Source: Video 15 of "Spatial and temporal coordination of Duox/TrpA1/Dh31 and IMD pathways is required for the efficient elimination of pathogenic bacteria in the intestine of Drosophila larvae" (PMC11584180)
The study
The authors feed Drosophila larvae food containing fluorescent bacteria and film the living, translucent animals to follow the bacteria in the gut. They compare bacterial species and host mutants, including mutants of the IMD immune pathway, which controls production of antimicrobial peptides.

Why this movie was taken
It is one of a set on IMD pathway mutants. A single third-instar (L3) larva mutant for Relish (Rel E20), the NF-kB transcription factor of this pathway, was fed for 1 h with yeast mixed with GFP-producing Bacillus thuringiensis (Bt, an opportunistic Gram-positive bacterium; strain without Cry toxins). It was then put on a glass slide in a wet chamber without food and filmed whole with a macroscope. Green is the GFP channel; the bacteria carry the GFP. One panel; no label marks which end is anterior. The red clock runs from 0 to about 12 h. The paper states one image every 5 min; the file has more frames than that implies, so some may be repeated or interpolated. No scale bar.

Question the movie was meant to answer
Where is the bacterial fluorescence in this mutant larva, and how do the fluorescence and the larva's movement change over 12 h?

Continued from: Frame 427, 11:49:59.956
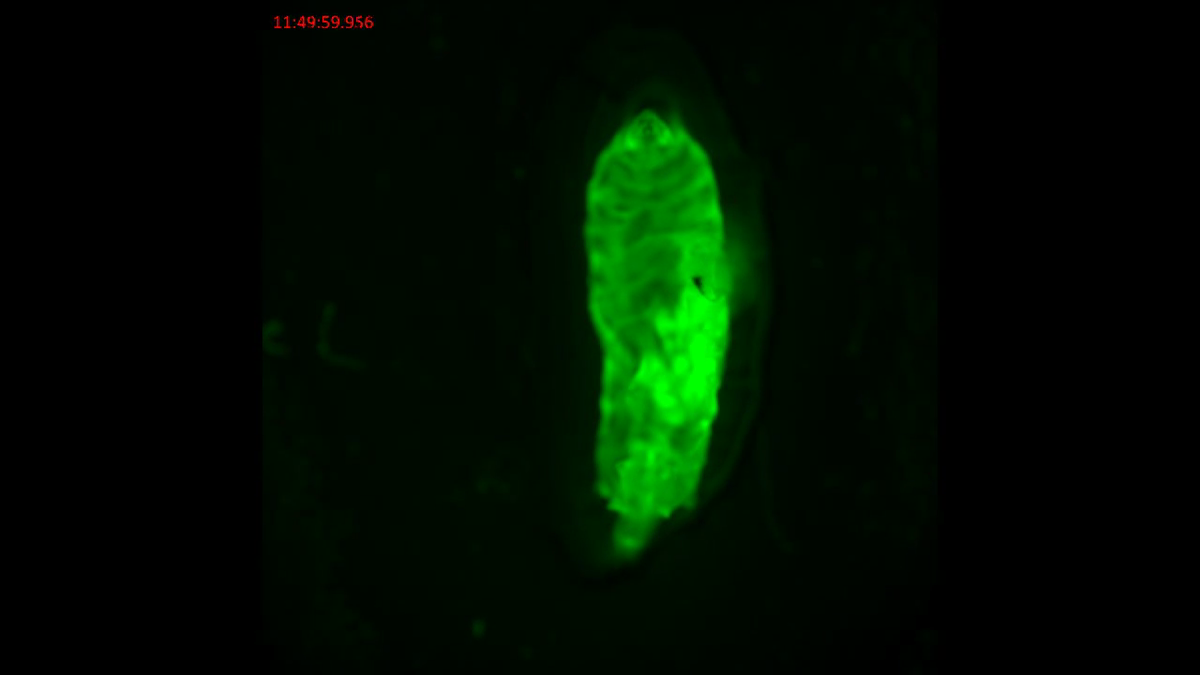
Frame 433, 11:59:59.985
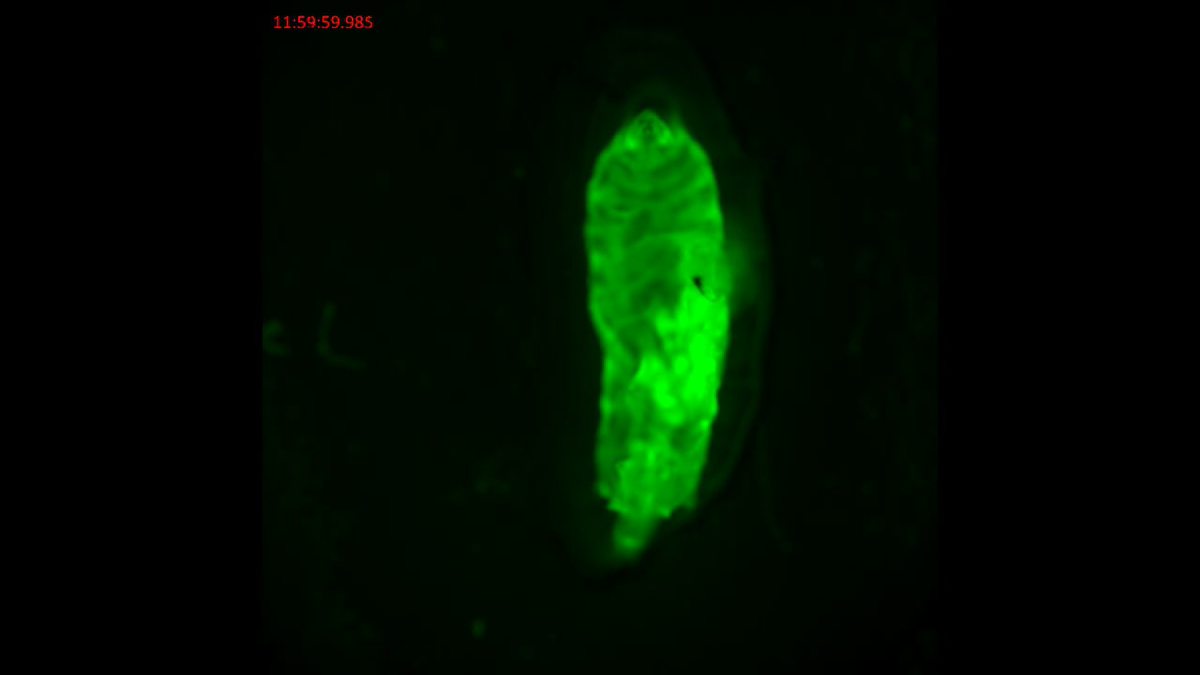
The larva and the fluorescence inside it did not visibly change in these last 10 min. The bright flank, the darker rounded organ, the tail patch and the wedge all keep their borders and brightness, and the body makes no contraction. The interval is too short to prove that growth has stopped, but it agrees with the plateau seen over the preceding hours. If Bt fills the body cavity, it is probably limited by exhausted oxygen or nutrients, while stable GFP keeps the signal high.

The movie therefore ends with a motionless, presumably dead larva whose fluorescence is no longer confined to the gut segment that first held the Bt. Relish loss did not prevent early retention, and the late spread fits bacteria surviving without IMD-dependent peptides. That link remains an inference, because the signal alone cannot separate living Bt from released GFP or dying-tissue autofluorescence.

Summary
The larval midgut moves food by peristalsis and limits microbes with the peritrophic matrix, acid, reactive oxygen and antimicrobial peptides. Without Relish, the IMD-dependent peptides should be missing. At 0 h the GFP-Bt form one dense mass, probably at the bend that ends the anterior midgut. The gut holds them there through 3 h, while the segment becomes a compact V and loses signal. The head draws back mostly in the first 20 min, and posture shifts end at about 85 min. From about 3 h 45 min the rear half gains fluorescence, and by 6 h the V merges with its surroundings. The front half follows, mainly from 6 h to 8 h 50 min, and the signal nears a plateau after about 10 h 20 min. The sequence fits retention without complete killing, then Bt multiplying in a dead or moribund larva. Released GFP and dying-tissue autofluorescence remain possible contributors; tail brightening also occurs in the study's control larva.

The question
The movie answers both parts well at its 5-min resolution. Fluorescence is concentrated in one gut segment at 0 and 3 h, rises across the rear half by 4 h 30 min, and occupies most of the body by 7 h 20 min. It is still brightest in the rear flank at 10 h 20 min and 12 h, with little late change. The larva shortens and shifts slightly early, never crawls, and is still after about 85 min, more than 2 h before fluorescence clearly spreads. Death is likely, but its exact time is unknown. In the study's control larva, Bt is also held anteriorly but vanishes by about 6 h, and the animal keeps moving. That contrast supports a role for Relish in clearance and survival, not retention, but one animal per condition cannot prove it, and the images cannot prove that Bt are alive or in the hemolymph.

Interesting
1. The larva stops moving before fluorescence spreads. A PGRP-LC mutant fed Bt also stills within about 2 h, whereas a Relish mutant fed Ecc, another bacterium, moves for about 5 h and keeps its bright gut mass for 12 h. I am confident of the order. Bt products or early, invisible invasion might stop the animal. Heartbeat imaging and timed hemolymph plating would test this.

2. Fluorescence rises in the rear hours before the front, and a rounded region stays darker; a dark wedge appears beside the mass before the spread. I am confident of the pattern. It could mean local escape and slow spread after circulation stops, but any link to the wedge is a guess. A gut-leak dye and sectioning with Bt staining would test this.

3. Fluorescence plateaus without Relish, even in unsaturated tissue. I am moderately confident that growth or GFP production slows. Oxygen or nutrient exhaustion, or sporulation, could explain it. Timed counts of total and heat-resistant bacteria and a viability stain would separate these.

